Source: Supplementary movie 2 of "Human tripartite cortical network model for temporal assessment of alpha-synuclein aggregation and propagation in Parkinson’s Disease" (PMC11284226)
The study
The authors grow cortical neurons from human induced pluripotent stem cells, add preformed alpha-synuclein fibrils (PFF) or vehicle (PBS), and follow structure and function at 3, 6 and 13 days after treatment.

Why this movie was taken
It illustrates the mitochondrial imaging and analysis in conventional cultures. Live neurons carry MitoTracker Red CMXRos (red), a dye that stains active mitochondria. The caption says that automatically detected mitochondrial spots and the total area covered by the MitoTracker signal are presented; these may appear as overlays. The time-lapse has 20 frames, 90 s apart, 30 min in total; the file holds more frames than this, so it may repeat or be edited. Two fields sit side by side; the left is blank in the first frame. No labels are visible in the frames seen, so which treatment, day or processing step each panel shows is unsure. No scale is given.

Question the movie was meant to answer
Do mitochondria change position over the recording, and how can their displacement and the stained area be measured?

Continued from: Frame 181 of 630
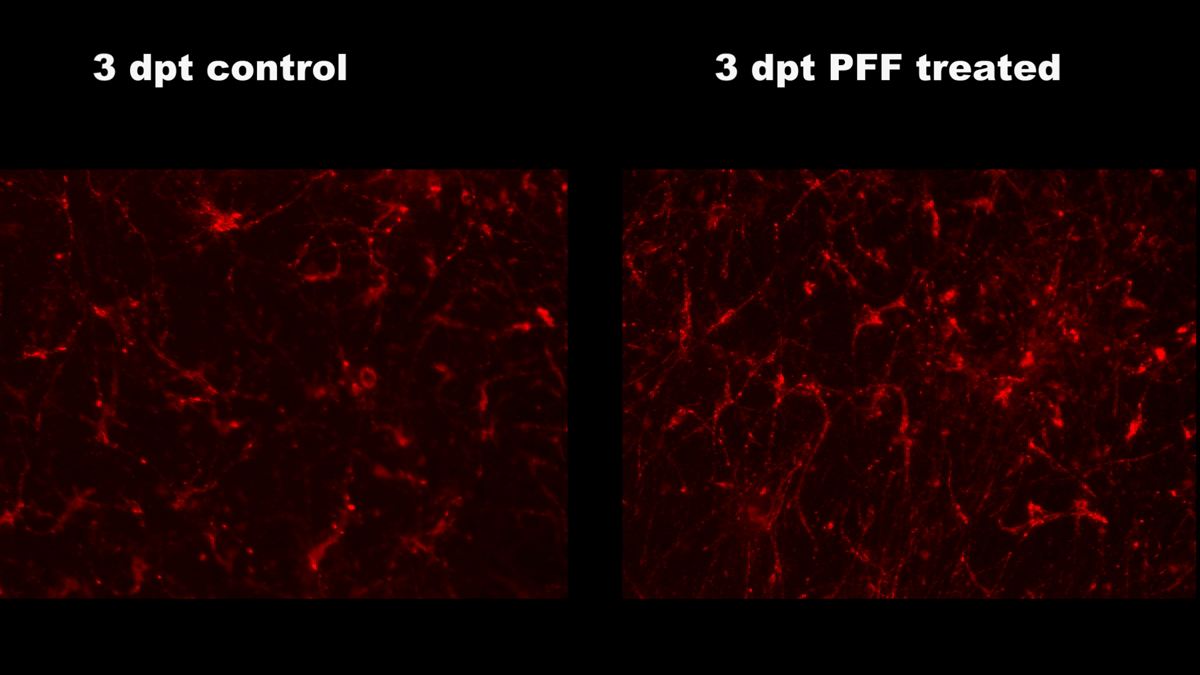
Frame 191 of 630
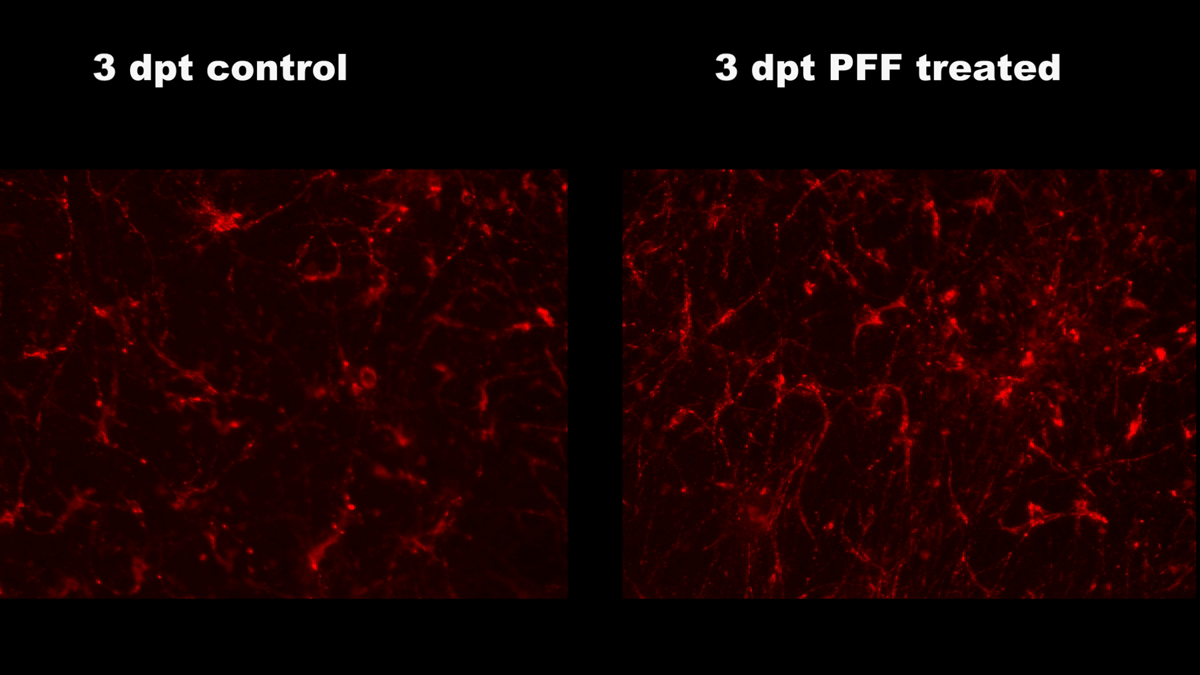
One new exposure shows the same pattern: a docked majority and a few creeping structures. In the control culture, the puncta along the long process of the radiating cell and along the neighbouring beaded neurite keep their order, and the ring stays closed. In the PFF-treated network, the swelling on the straight process advances slightly again, while the cell bodies around it do not shift with it, so the whole field is not drifting. Faint neurites look slightly crisper at the end across both cultures, which points to compression and not to mitochondria gaining dye or potential.

One control structure needs a revised reading. I took the curved bands as mitochondria pressed around nuclei, but the band below the radiating cell tapers at its ends into thin, beaded strands. It could equally be a bent, mitochondria-rich process or an elongated soma giving rise to neurites. Dense packing there would fit a proximal compartment, where mitochondria typically crowd before thinning into separate organelles further out.

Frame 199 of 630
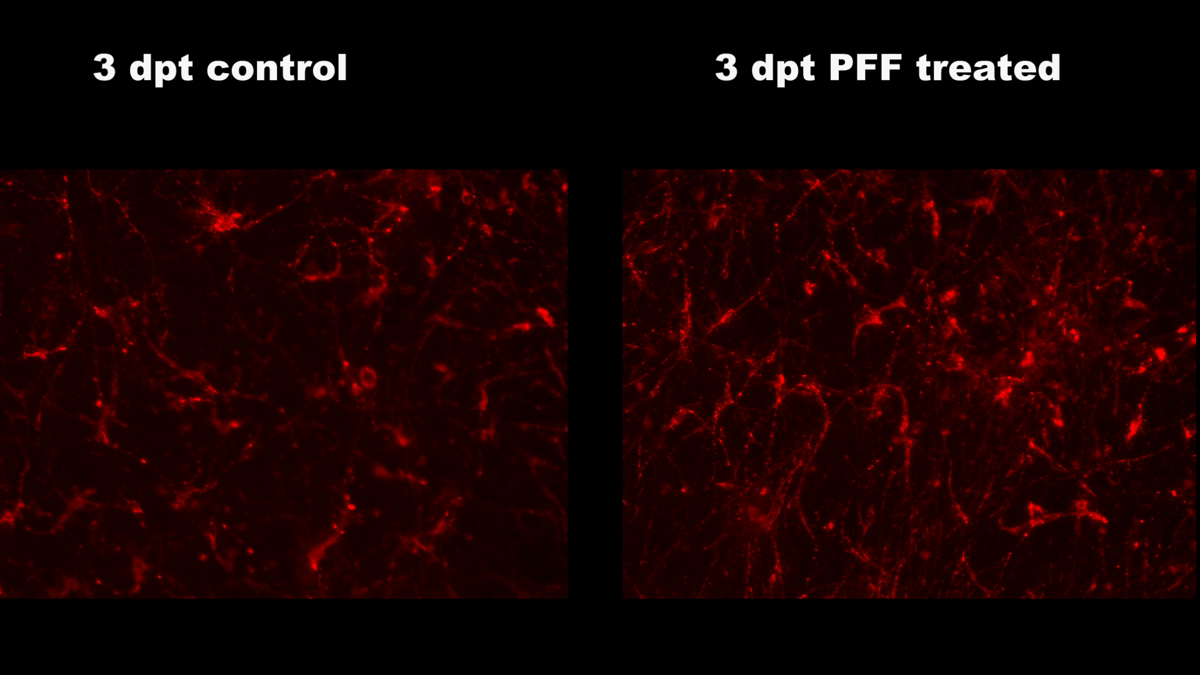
Mitochondria in both cultures hold their positions, with no directed run visible. In the control culture, the beaded neurite that descends into a thick stained patch keeps its bright puncta in the same order, and the curved band beside it keeps both beaded ends. The ring and the small bodies touching it are also unchanged, so no cell there is swelling or breaking up. The PFF-treated network keeps its arching neurites and stained cluster, and even the swelling on the straight process does not advance.

That pause is not biological: no new exposure arrives in this stretch, so it adds nothing to the evidence for docking. Bright puncta also dominate what can be followed in this movie. In neurons generally, moving axonal mitochondria are often small and could be lost among the faint spots, so the visible sample probably favours stationary organelles and large, slow movers such as the swelling.

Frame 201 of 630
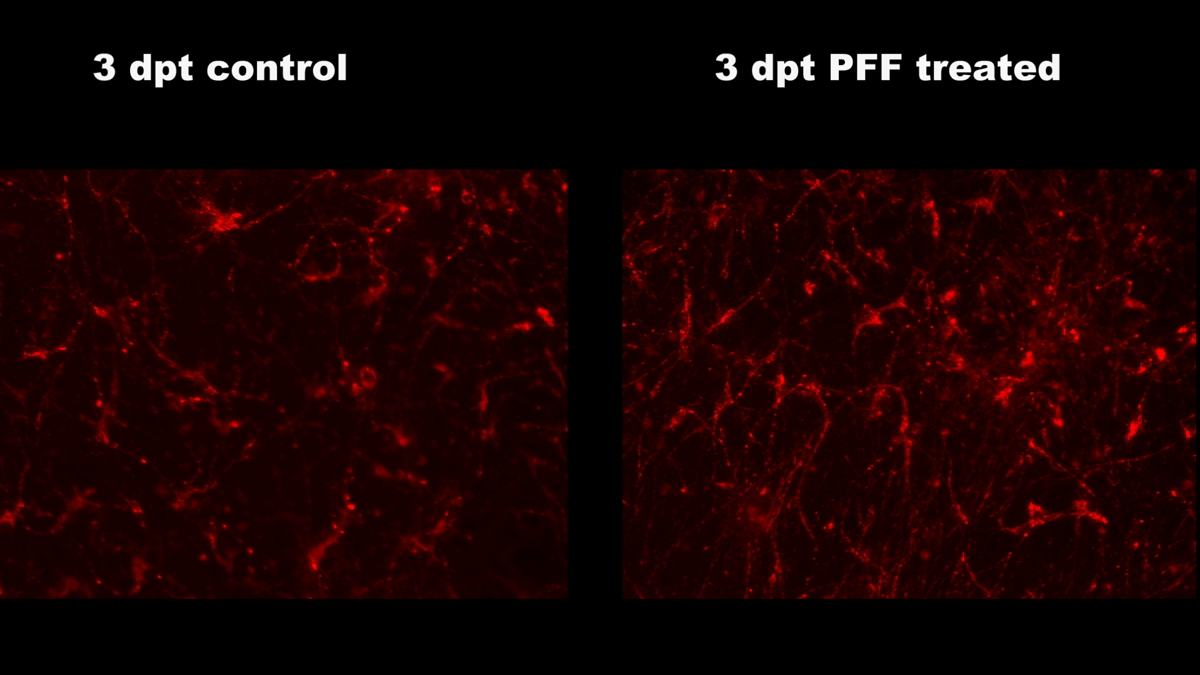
One new exposure leaves nearly all resolvable mitochondria in place in both cultures. In the control culture, the radiating cell keeps the same order of puncta along its long process, the curved band keeps its beaded ends, and the ring keeps its dark core. A small punctate segment below the ring-shaped cell loses some contrast in its brightest spot, but it stays in place, so this is not a mitochondrion departing or losing potential. The PFF-treated neurons likewise keep their arching, beaded neurites, while the swelling on the straight process moves a little nearer to its thickly stained cell.

Faint processes become slightly clearer in both cultures together, as they did around frame 191. Separate cultures would not share such a change biologically, so compression is the likely cause. In an area measurement, such faint signal could cross the detection threshold and mimic a gain in mitochondria, whereas the bright puncta give a more reliable sign that most of the resolved organelles remain docked.

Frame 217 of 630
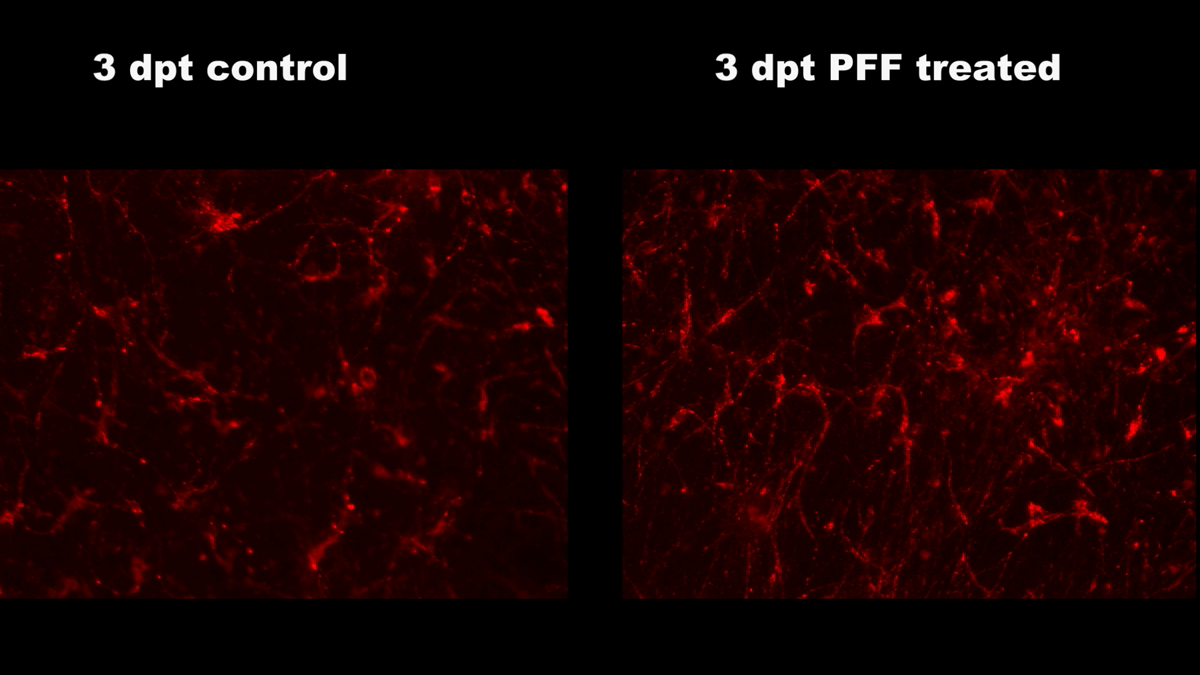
Most mitochondria again stay put over one new exposure. In the control neurites, puncta beside the curved band and in the short beaded chain below the ring-shaped cell keep their order and spacing, while the ring and its neighbouring bodies hold their shape. The PFF-treated neurons keep the same arching neurites and stained cluster. Slight changes in the clarity of faint puncta come and go without direction, so they are not runs, fission or fusion.

The straight process in the PFF-treated network is the exception. Its swelling creeps on, and the stained end beyond it has been drawing back too, more slowly, so the stained segment at the tip is lengthening as well as shifting. That matters because a mitochondrion carried along by a moving neurite registers as displaced without any motor-driven run. In chick sensory neurons, docked mitochondria move in bulk with the microtubules and are pulled back when the axon is made to retract (PMC5544698). The same may be happening here, which would make this displacement a sign of neurite remodelling. A membrane marker would be needed to tell.

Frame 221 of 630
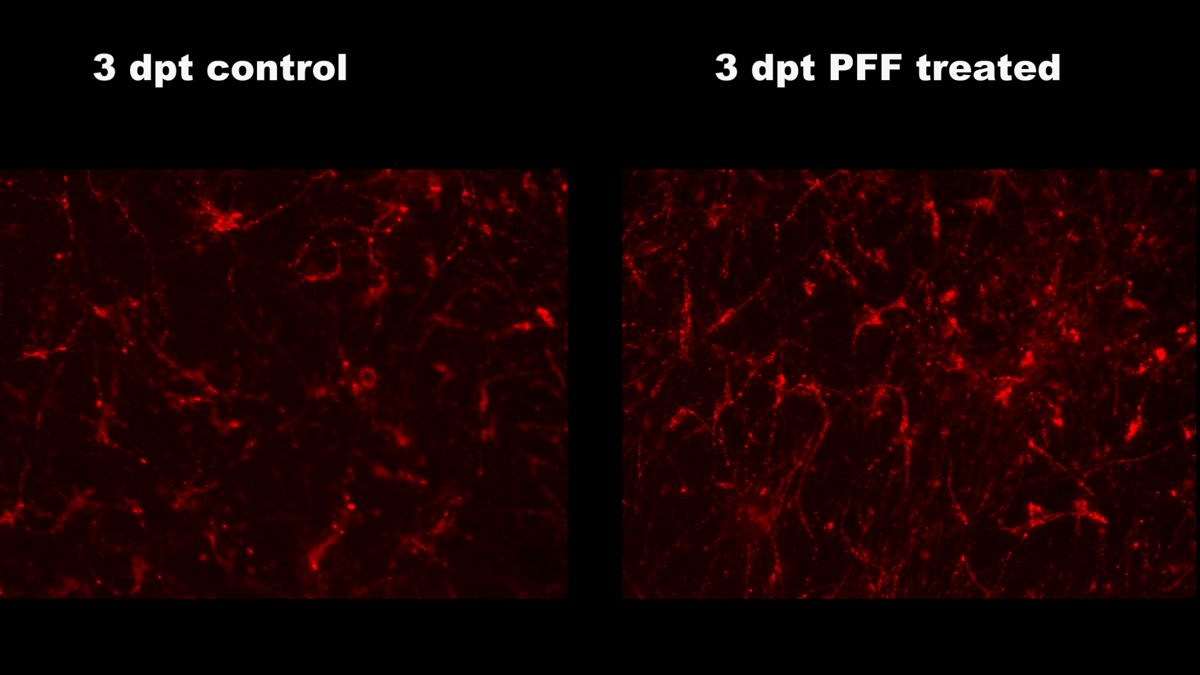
Over one new exposure, nearly all mitochondria in both cultures stay in place. In the control culture, the bright puncta on the angled, beaded neurite above the ring-shaped cell keep their order and spacing, and the curved band beside it keeps its outline. Several faint control neurites become easier to trace at the end, but they lie along existing paths, so they are not new outgrowth or mitochondria arriving. The PFF-treated neurons keep their arching neurites and stained cluster, and the swelling on the straight process shifts only slightly.

Some of the steady control puncta sit where this neurite bends and meets thinner processes. In mature retinal ganglion cell dendrites, mitochondria are strongly enriched at branch points and stop moving (PMC4749546). Docking at a branch, where ATP can reach both arms, may be happening here. MitoTracker alone cannot tell a true branch from two neurites crossing, so this remains a guess, and the interval shows no treatment difference in motility.

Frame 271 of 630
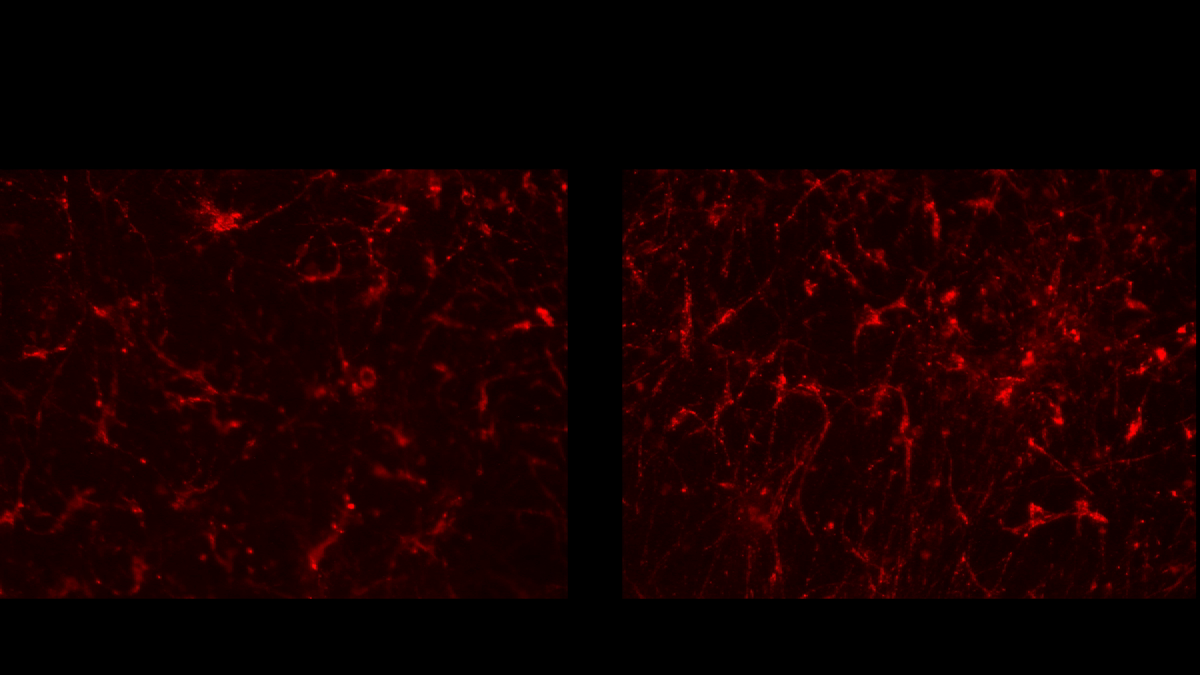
The mitochondria-rich swelling in the PFF-treated network travels visibly along its straight process, by about half a cell-body width over five exposures. The two densely stained cells beside it, joined by their own mitochondria-rich process, stay in place, so neither stage drift nor movement of the whole culture carried it. As it moves, the swelling becomes thinner and more drawn out, so the process now looks more evenly filled. The stained end behind it withdraws too. A retracting neurite tip spreading its mitochondria into the shaft would look like this, and so would a cluster of organelles dispersing as motors pull it back.

Most mitochondria do not share this movement. The overlapping cell cluster and the control's radiating cell keep their layout, and the control's spindle-shaped body stays where it came to rest. A punctum at the edge of the PFF-treated cluster moves on toward it after slowing earlier, a stop-and-go pattern expected of transport, though a shifting neurite could also produce it. The treatment labels drop out, but the fields are the same, so their identities carry over.

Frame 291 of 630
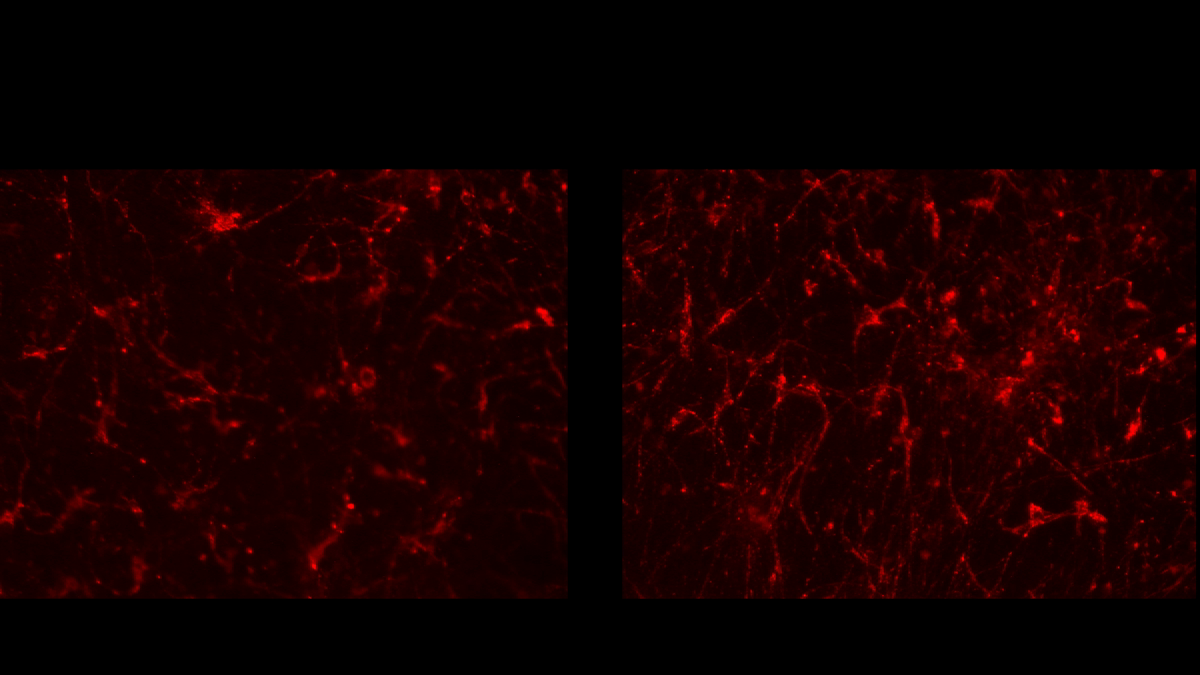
The straight process in the PFF-treated network continues to draw its swelling inward over two new exposures, while the glowing cluster and the two joined cells keep their outlines. Faint puncta around the cluster mostly vary in clarity without moving, although the one at its edge still creeps toward it. The control culture shows no comparable shift in this short time.

The process also shows that mitochondrial packing in a neurite need not be fixed. I called it beaded, and its signal is now nearly continuous and thins toward one end, partly because the swelling has spread into it, whereas finer neurites nearby carry separate puncta. In cortical pyramidal neurons, dendrites hold long, tubular mitochondria and axons hold uniformly short ones (PMC6258764), so this could be a dendrite among axons. Its changing fill weakens that guess, which needs a compartment marker, and blur could merge close organelles. The distinction matters for the analysis, because spot detection suits separate mitochondria, while continuous stretches are better captured by stained area.

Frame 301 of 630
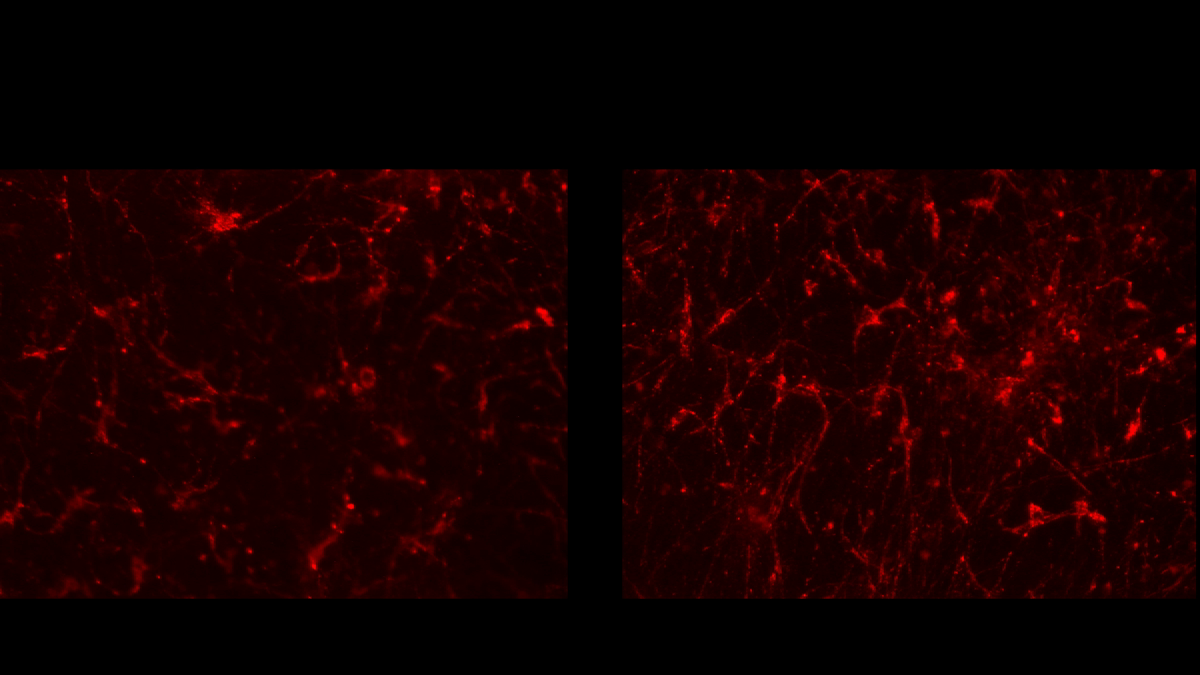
The cultures reach a new exposure with most mitochondria in their established places. In the control culture, the puncta along the radiating cell's process and on the beaded neurite nearby keep their order. The ring keeps its size and dark core, but its rim is now about 30% dimmer than when the control came into view; other control cells have dimmed less or even brightened, so focus drift or a change in that cell is likelier than uniform bleaching. In the PFF-treated network the swelling takes one more step, for a total of about two and a half cell-body widths along its process since the start.

The curved control band remains ambiguous. Its beaded ends rise and partly enclose a dim, rounded glow, which could be an out-of-focus cell body. If so, the band might be a mitochondria-rich process curving around that cell, or the cell's own perinuclear mitochondria at its edge. A nuclear or membrane marker would be needed to decide. For the analysis, diffuse signal like this could add to stained area at a low threshold without yielding a trackable mitochondrion.

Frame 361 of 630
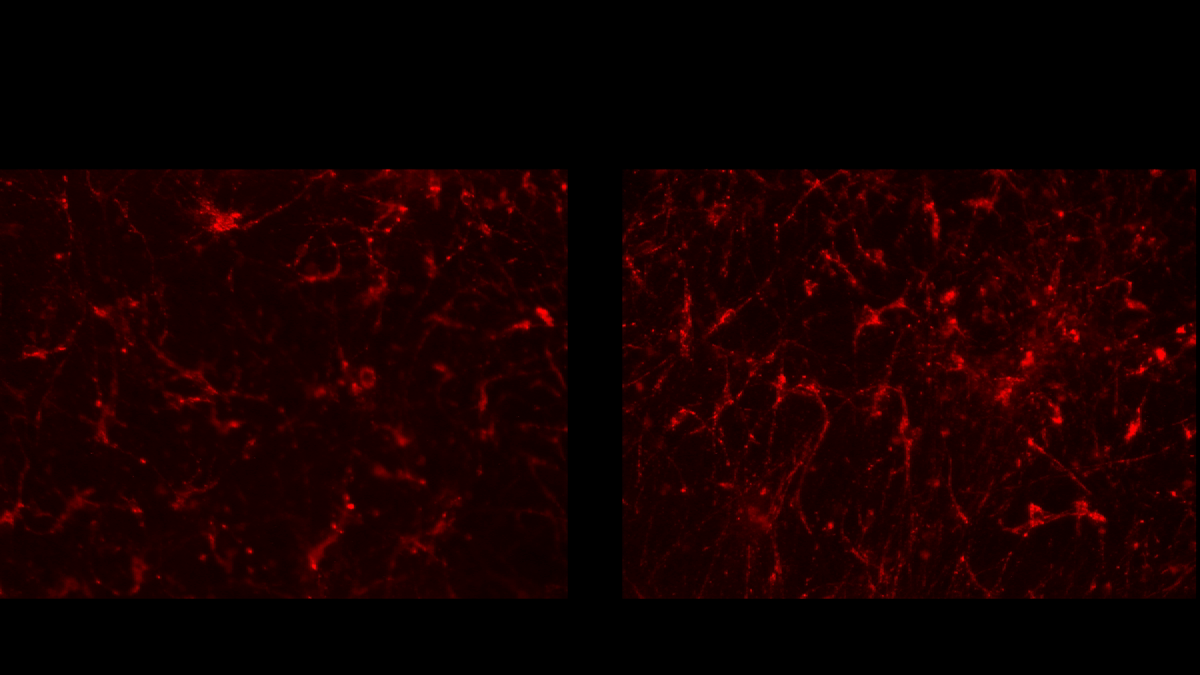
Neither culture redistributes its mitochondria, because no new exposure arrives in this interval. In the PFF-treated network, the glowing cluster, the mitochondria-rich process below it and the tapered cell with a hooked process at its edge keep their shapes, and the swelling that had been creeping along the straight process stops with everything else. The control culture's ring-shaped and radiating cells are also unchanged. Faint neurites fade and sharpen only through compression. A simultaneous halt in both cultures is not a biological arrest, so this stability does not test docking or a fibril effect.

Several compact, rounded bodies at the cluster's edge are bright and intact. They could be small somata whose mitochondria fill the cytoplasm around the nucleus, or cells rounding up under stress. Their signal shows only that they took up dye, and was probably driven by polarised mitochondria at loading. Similar compact bodies lie beside the control ring, so their presence alone does not indicate fibril toxicity.

